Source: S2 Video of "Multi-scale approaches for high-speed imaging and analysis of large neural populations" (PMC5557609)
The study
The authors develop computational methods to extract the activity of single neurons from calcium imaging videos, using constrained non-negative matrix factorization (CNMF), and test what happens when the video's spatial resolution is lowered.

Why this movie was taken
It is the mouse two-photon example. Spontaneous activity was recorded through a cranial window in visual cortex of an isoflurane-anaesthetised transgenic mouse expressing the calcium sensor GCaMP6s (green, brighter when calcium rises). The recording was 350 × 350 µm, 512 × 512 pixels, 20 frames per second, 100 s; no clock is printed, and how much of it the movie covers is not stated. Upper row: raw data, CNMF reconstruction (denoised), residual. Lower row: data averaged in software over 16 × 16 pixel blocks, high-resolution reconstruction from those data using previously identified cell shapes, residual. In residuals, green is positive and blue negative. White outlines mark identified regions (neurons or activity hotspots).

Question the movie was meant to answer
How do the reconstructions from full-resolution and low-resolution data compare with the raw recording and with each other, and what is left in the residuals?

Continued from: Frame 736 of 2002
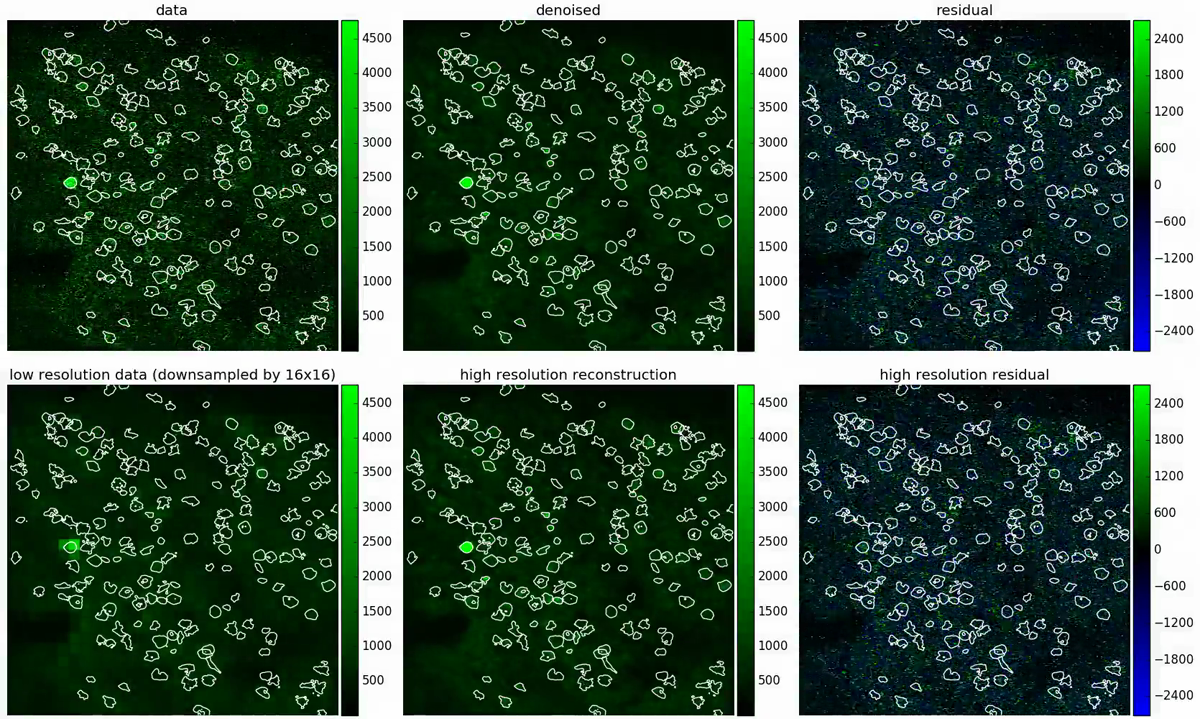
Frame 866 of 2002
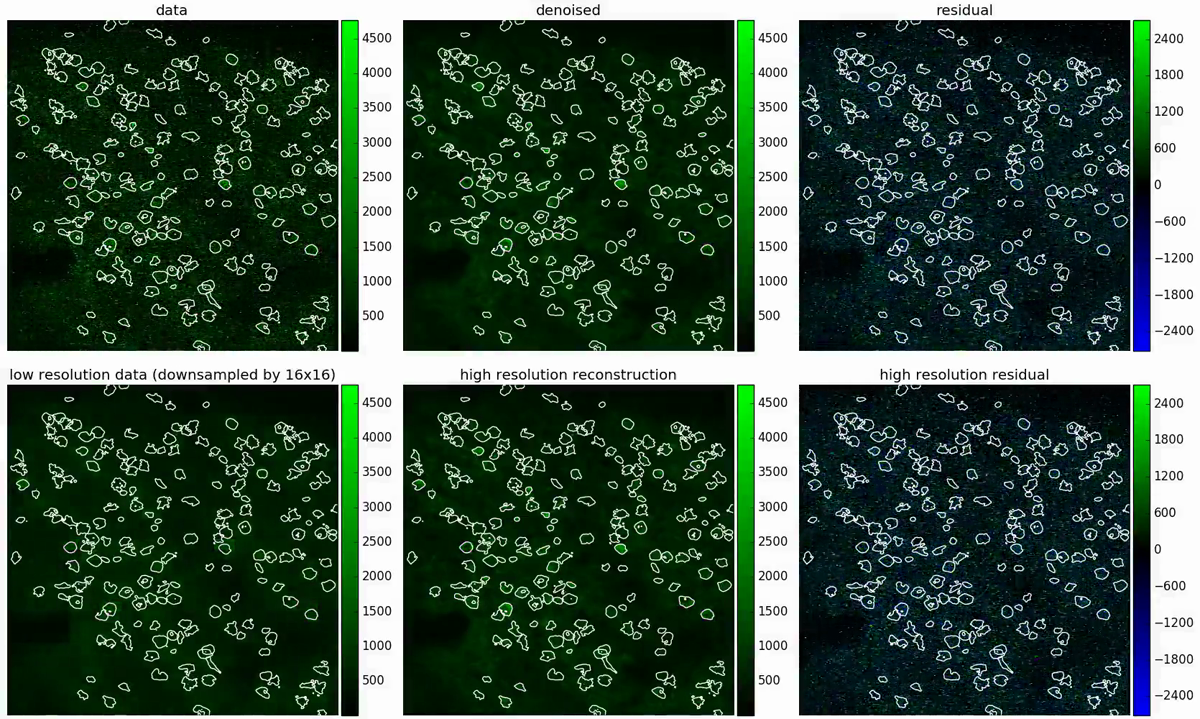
The network drops back to a few active neurons at a time over 6.5 s, but on a modestly raised background. The neuron that had fired so abruptly is much dimmer by frame 758, 1.1 s on, as expected when a brief burst ends and GCaMP6s unbinds calcium. The neuropil brightening of frame 736 and its positive patches fade within about half a second, supporting a transient signal.

One neuron rises from frame 757 and a second, about 115 µm away, some 0.6 s later; both are strong by frame 779. Both remain elevated at frame 801, so further spikes probably sustained them. They fade by frame 823, when a neuron near the probable vessel, some 135 µm from the nearer one, is strong. As it declines, a cell at the field's edge takes over, strong at frame 837 and weak by frame 866. The neuropil sits slightly above rest from about frame 765 to 850, reaching perhaps a third of a large burst's rise, so weak shared drive could bias which cells fire. The sequence alone cannot separate that from relay or independent firing.

By frame 866 the neuron that opened the sequence shows a second, smaller transient, already declining. Both reconstructions follow this sequence in the same outlines, and neither residual keeps a clear cell-shaped transient.

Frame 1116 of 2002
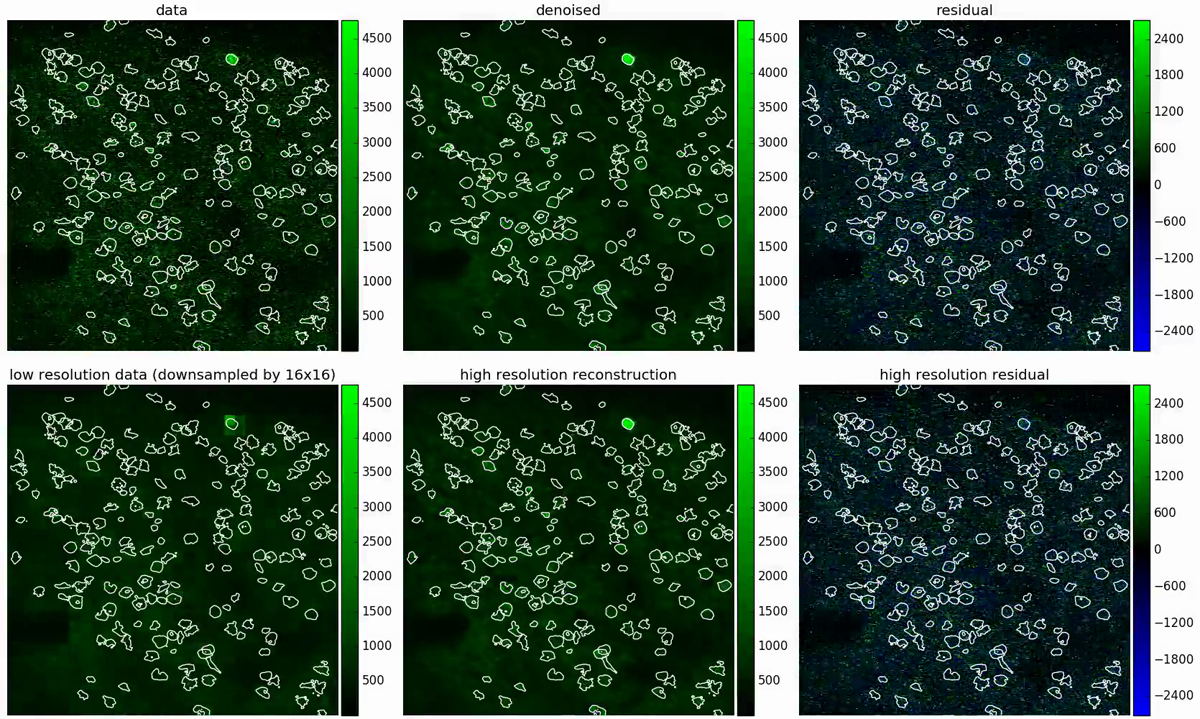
Sparse firing is interrupted by two small multi-cell events, and one cell fires twice. A neuron near the edge of the field, the isolated one that fired near frame 596, is elevated at frame 908, fades by frame 949 and is near baseline calcium by frame 991. It starts again near frame 1080, about 9 s after its first transient here, and is much stronger, still bright at frame 1116, probably because it fired a larger group of spikes. Repeated strong drive to this cell or high excitability could explain the return; these events do not show a rhythm.

Between them, a neuron in the crowded cluster near the probable vessel brightens by frame 981. Several other cells and hotspots up to about 280 µm apart then light within half a second, peaking near frame 1005, and a cluster neighbour about 70 µm from the first is strong at frame 1033 and dim by frame 1074. The neuropil rises briefly around frame 1005, to roughly 40% of a large burst's rise. It does so again around frame 1097, with the repeating neuron and several weaker outlines. Weak shared input that recruits only a few cells is therefore likelier than purely independent firing.

Both reconstructions return the strong transients to the same cells despite the block-shaped halos. In a very small outline among the hotspots the low-resolution version can lose up to half the signal, probably because a 16 × 16 block holds little of it.

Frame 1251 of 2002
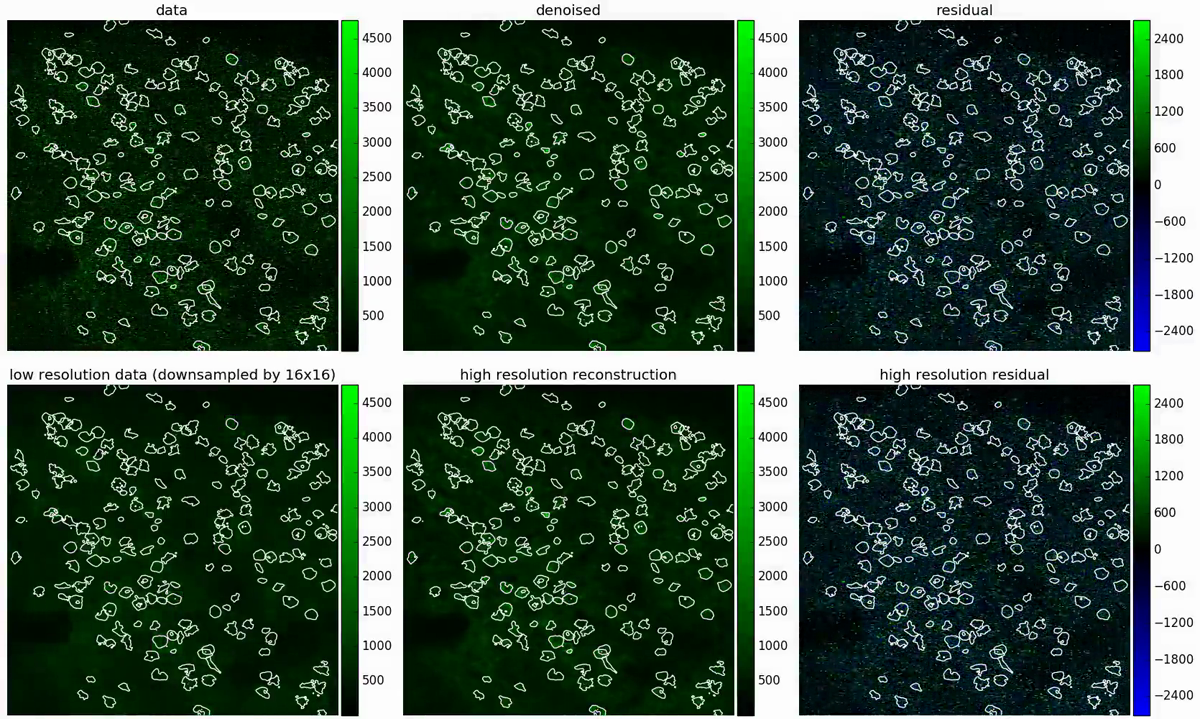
The repeating neuron stops firing, and after a pause one distant cell takes its turn before the network goes quiet. The repeating neuron is much dimmer by frame 1139, 1.15 s on, and low by frame 1161, as expected when GCaMP6s unbinds without further spikes.

Around frame 1183 a neuron about 240 µm away, on the probable vessel's side of the field, brightens strongly. It is still clearly elevated at frame 1206 but dim by frame 1229, so it probably fired a short group of spikes. The neuropil brightens for about a second with it, most in that part of the field but also elsewhere, by roughly a third of a large burst's rise, and one distant cell flickers weakly. With the first cell already silent, direct relay from it is unlikely; a weak, brief shared input that brought one neuron strongly to threshold fits better.

By frame 1251 no neuron is strongly active, and only a tiny hotspot, probably a process, has lit. Both reconstructions assign the large transient to the same cell with nearly the same strength, but the hotspot is about a third weaker in the low-resolution version, as expected when a structure much smaller than a block is averaged. The repeating neuron leaves nothing above noise in either residual.

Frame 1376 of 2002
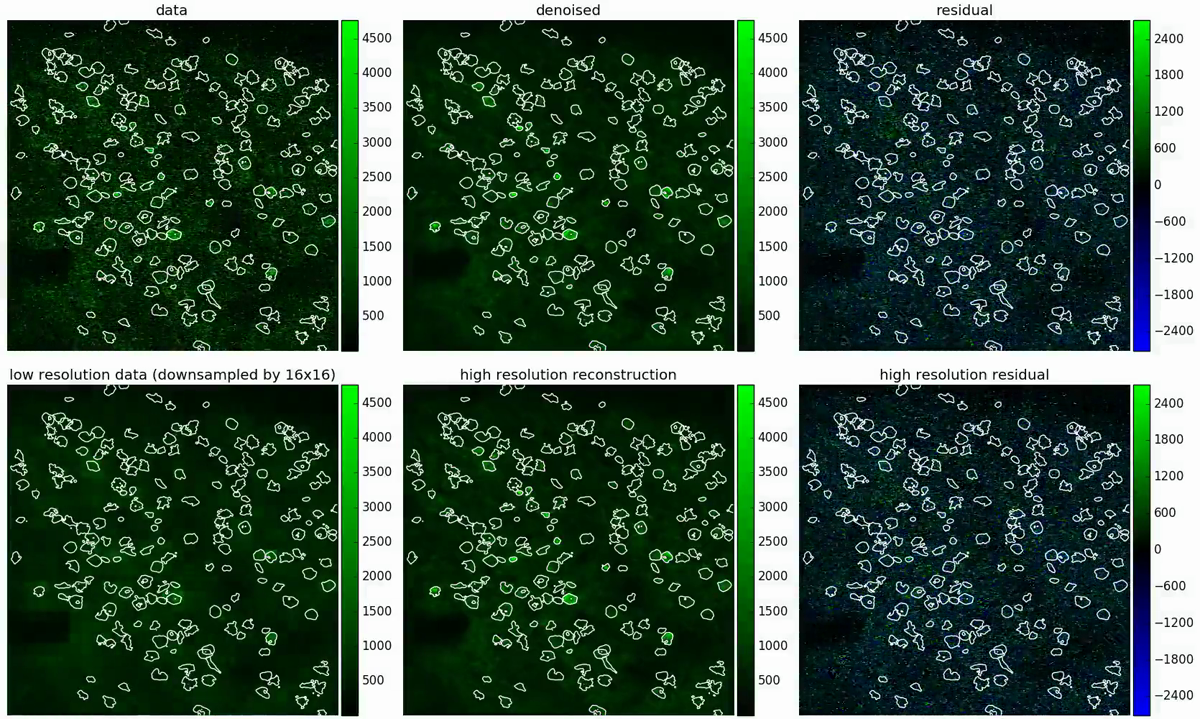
The network ends its sparse phase with a third widespread burst. For most of these 6.25 s it stays quiet, apart from a modest transient in a cluster neuron near the probable vessel around frames 1301 to 1313, which has mostly faded by frame 1334. One neuron then fires ahead of the rest: it starts to rise near frame 1353, is strong by frame 1357 and is already fading at frame 1376. The neuropil stays at rest until about frame 1369, so this cell leads the pooled signal by most of a second. Between frames 1369 and 1377 roughly ten other outlines light up across about 300 µm, including a strong cell in the crowded cluster and several small hotspots.

The neuropil brightens throughout the field with them, so pooled calcium in local axons and dendrites has risen too. Together these favour shared synaptic input over chance overlap, probably a brief active period breaking through isoflurane's suppression. The early cell may be unusually excitable or simply coincidental. Most outlined cells still stay dim, so recruitment is again selective.

Both reconstructions pick out the same cells. Positive patches remain in both residuals, as at frame 736, supporting the idea that the smooth background model misses local neuropil activity whatever the resolution.

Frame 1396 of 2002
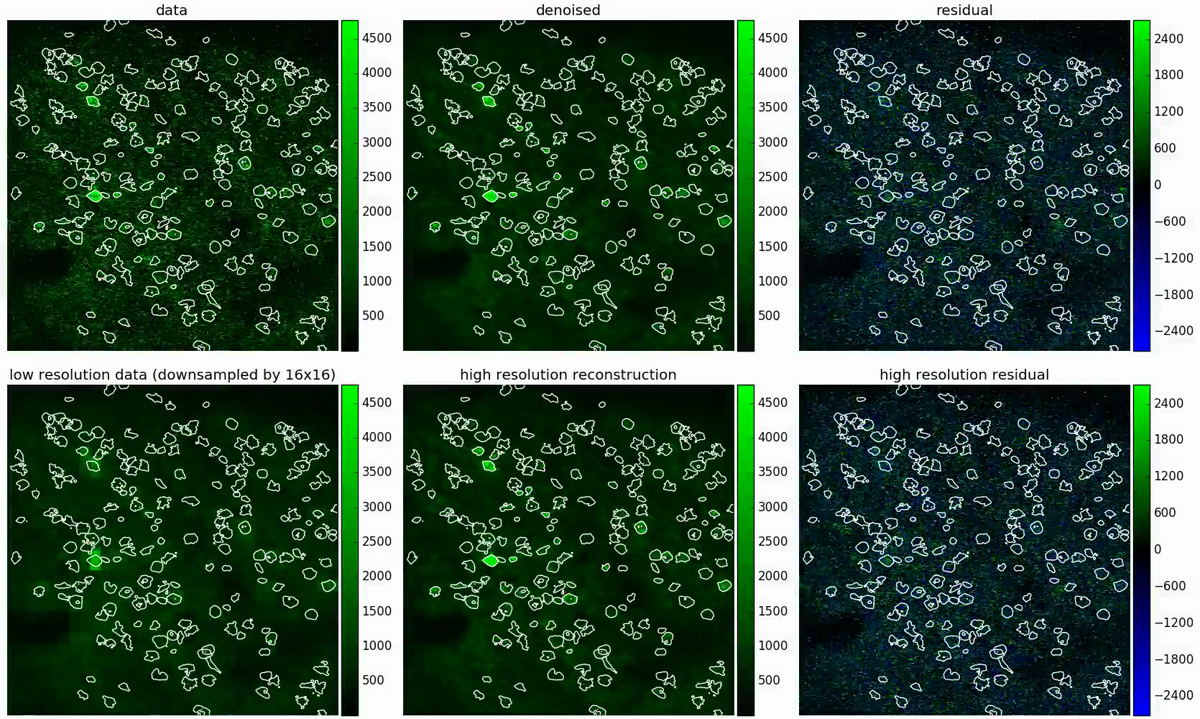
The third burst reaches its peak while its lead passes between neurons. The crowded-cluster neuron that was strong at frame 1376 dims over the next second, as expected once its spiking slows and GCaMP6s unbinds calcium. Meanwhile a neuron that was only moderately elevated strengthens by frames 1383 to 1389 and stays bright, probably through further spikes. Another, about 100 µm from each, is near baseline at frame 1389 but strongly raised by frame 1393 and among the brightest cells at frame 1396, suggesting a tight group of spikes. Its late start, as in the first burst, could reflect weaker or later input, but independent firing cannot be excluded. The neuropil keeps rising through this handover and is brightest around frames 1393 to 1397, so the late starter fires near the peak of pooled drive rather than after it.

Patches of neuropil outside any outline appear in both residuals, one around frames 1377 to 1385 and another near frame 1389, each strong for only a fraction of a second. They further support local process activity missed by the background model. Despite the block-shaped halos, both reconstructions follow the handover in the same cells and leave no strong cell-shaped residual.

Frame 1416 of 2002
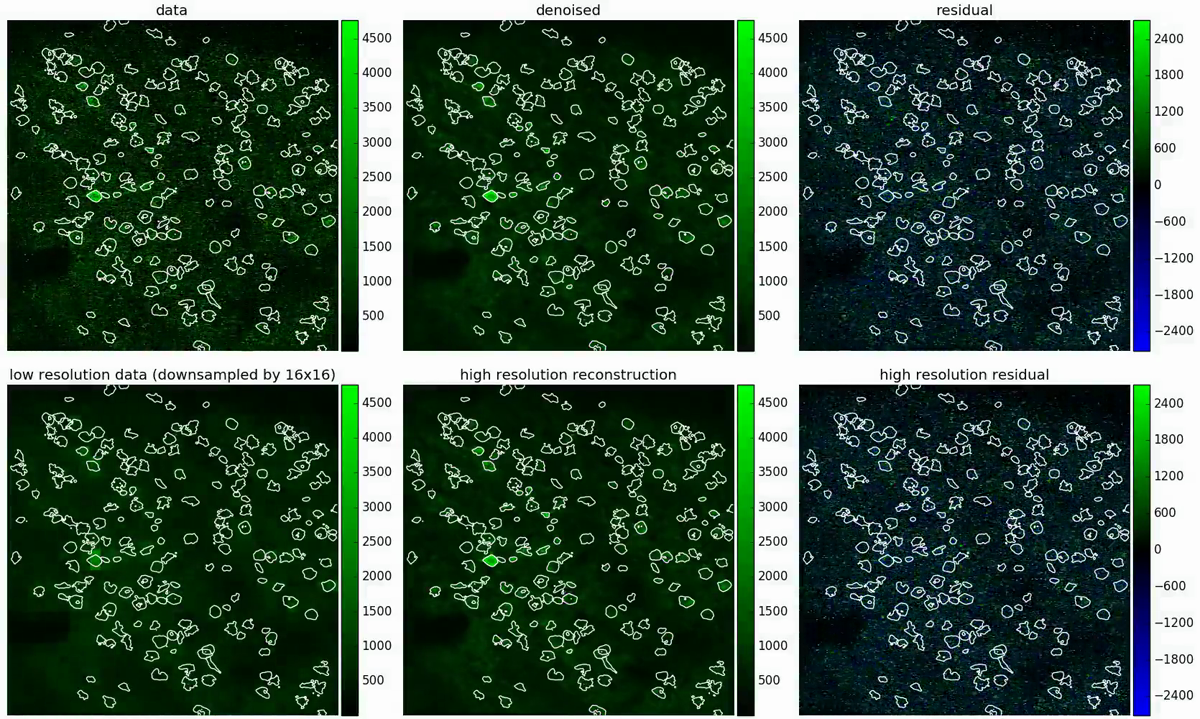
The third burst is now ending, with its neurons fading in roughly the order they joined. Over this 1 s, the neuron that had strengthened around frame 1383 dims to a moderate level, as expected when its spikes become few and GCaMP6s slowly unbinds calcium. The late starter, about 100 µm away, stays strong through frame 1413 and is only somewhat dimmer at frame 1416. Its slow decline probably reflects a few further spikes, although lingering sensor signal after one strong group of spikes could contribute.

The neuropil loses more than half of its rise, so the pooled drive recedes while the late starter is still bright. A small outlined region about 55 µm from the late starter brightens modestly by frames 1409 to 1416, so weak local activity continues; it may be a process rather than a cell body.

Both reconstructions follow the two fading neurons and this weaker signal. Neither residual holds a strong cell-shaped transient, and the earlier neuropil patches do not return.

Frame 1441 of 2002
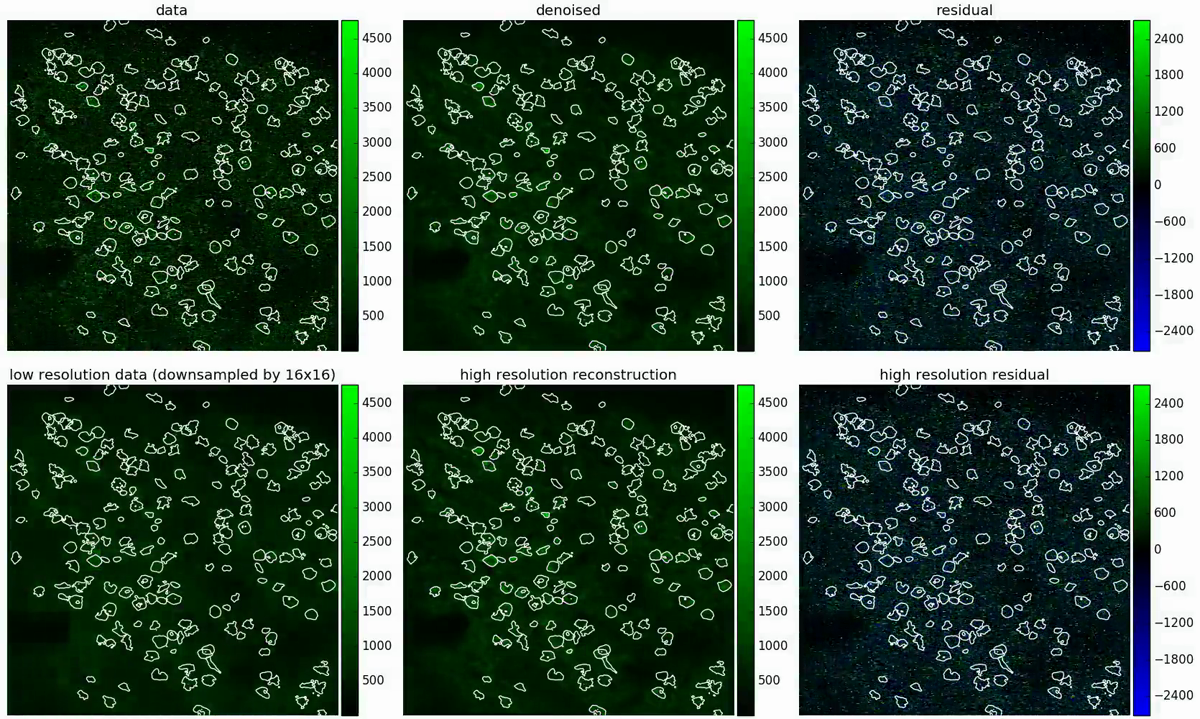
The third burst's last strong neuron falls silent, and the network returns to sparse, low activity. The late starter is still bright at frame 1420, clearly dimmer by frame 1429, and only weakly elevated by frame 1441, 1.25 s after the last note. This drop is faster than its slow decline from about frame 1393 to 1416, so further spikes probably sustained that earlier phase and have now stopped, leaving calcium clearance and GCaMP6s unbinding to lower the signal. The earlier neuron, which had already dimmed to a moderate level, fades further, and no comparably strong cell takes over. The neuropil is back at its resting level, so the shared drive has probably ended, although a few cells keep modest signals.

Both reconstructions follow the decline in the same outlines as the block halo shrinks. Among the dim outlines the two versions scatter: some are brighter in the low-resolution one and nearly as many dimmer, probably because separating dim cells from blended background is noisy. Neither residual shows a clear cell-shaped remnant of the burst.

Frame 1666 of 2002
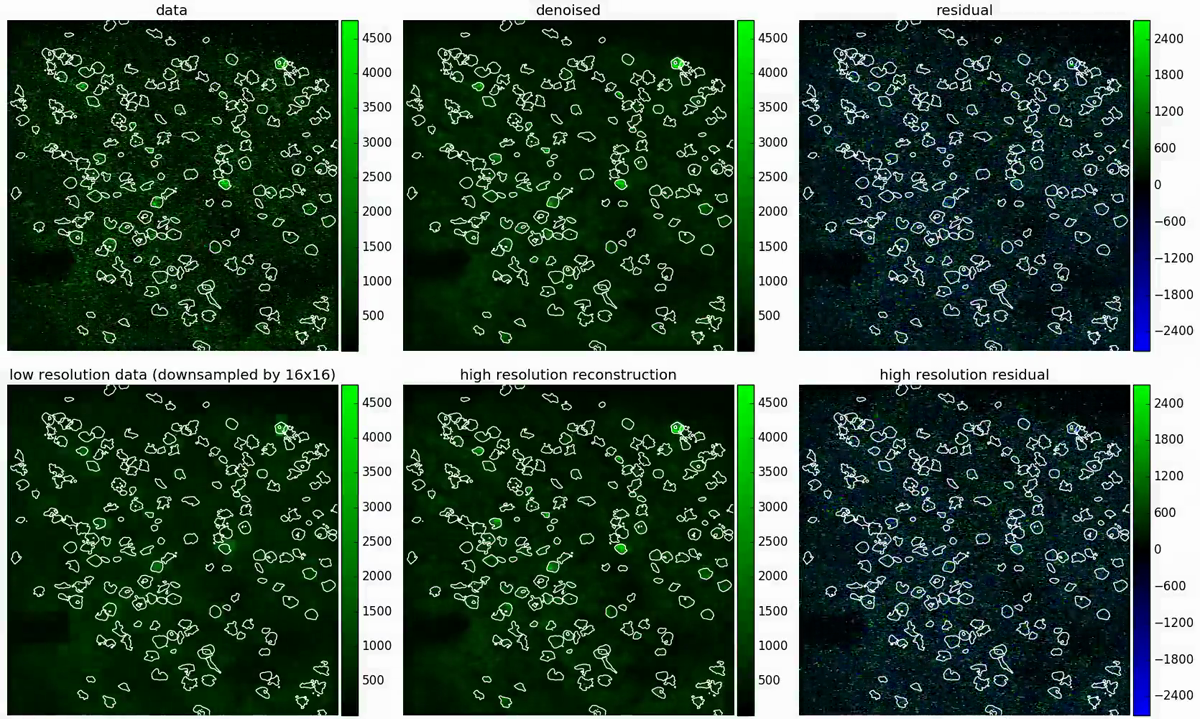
The network stays mostly sparse for these 11.25 s, then enters what is probably a fourth burst. One neuron stands out: it is strongly elevated at frame 1553, weaker by frame 1591 and close to baseline by frame 1629, as expected from a short group of spikes followed by calcium clearance and GCaMP6s unbinding. Small hotspots light with it, and the neuropil swells weakly, peaking near frame 1601 with few cells active.

The burst builds in two steps. From about frame 1637 one neuron becomes strong and a few others brighten moderately while the neuropil rises modestly near frame 1649 and sinks back. By frame 1666 a second neuron about 140 µm away is strong too and several others are starting, but the neuropil has only begun to rise again. Shared synaptic input is likelier than chance overlap, with a weak wave probably preceding a stronger one. The four largest bursts come at irregular gaps, roughly 13, 54 and 15 s, arguing against a fixed rhythm.

Near frame 1537 a patch some 25 µm across, outside every outline, brightens for about a second in the raw data and in both residuals. It is probably a cell or process that was never identified, so neither resolution can represent it. The two strong cells at frame 1666 are diluted into weak blocks by averaging, yet the reconstruction restores them within their outlines, one about a fifth weaker than at full resolution.

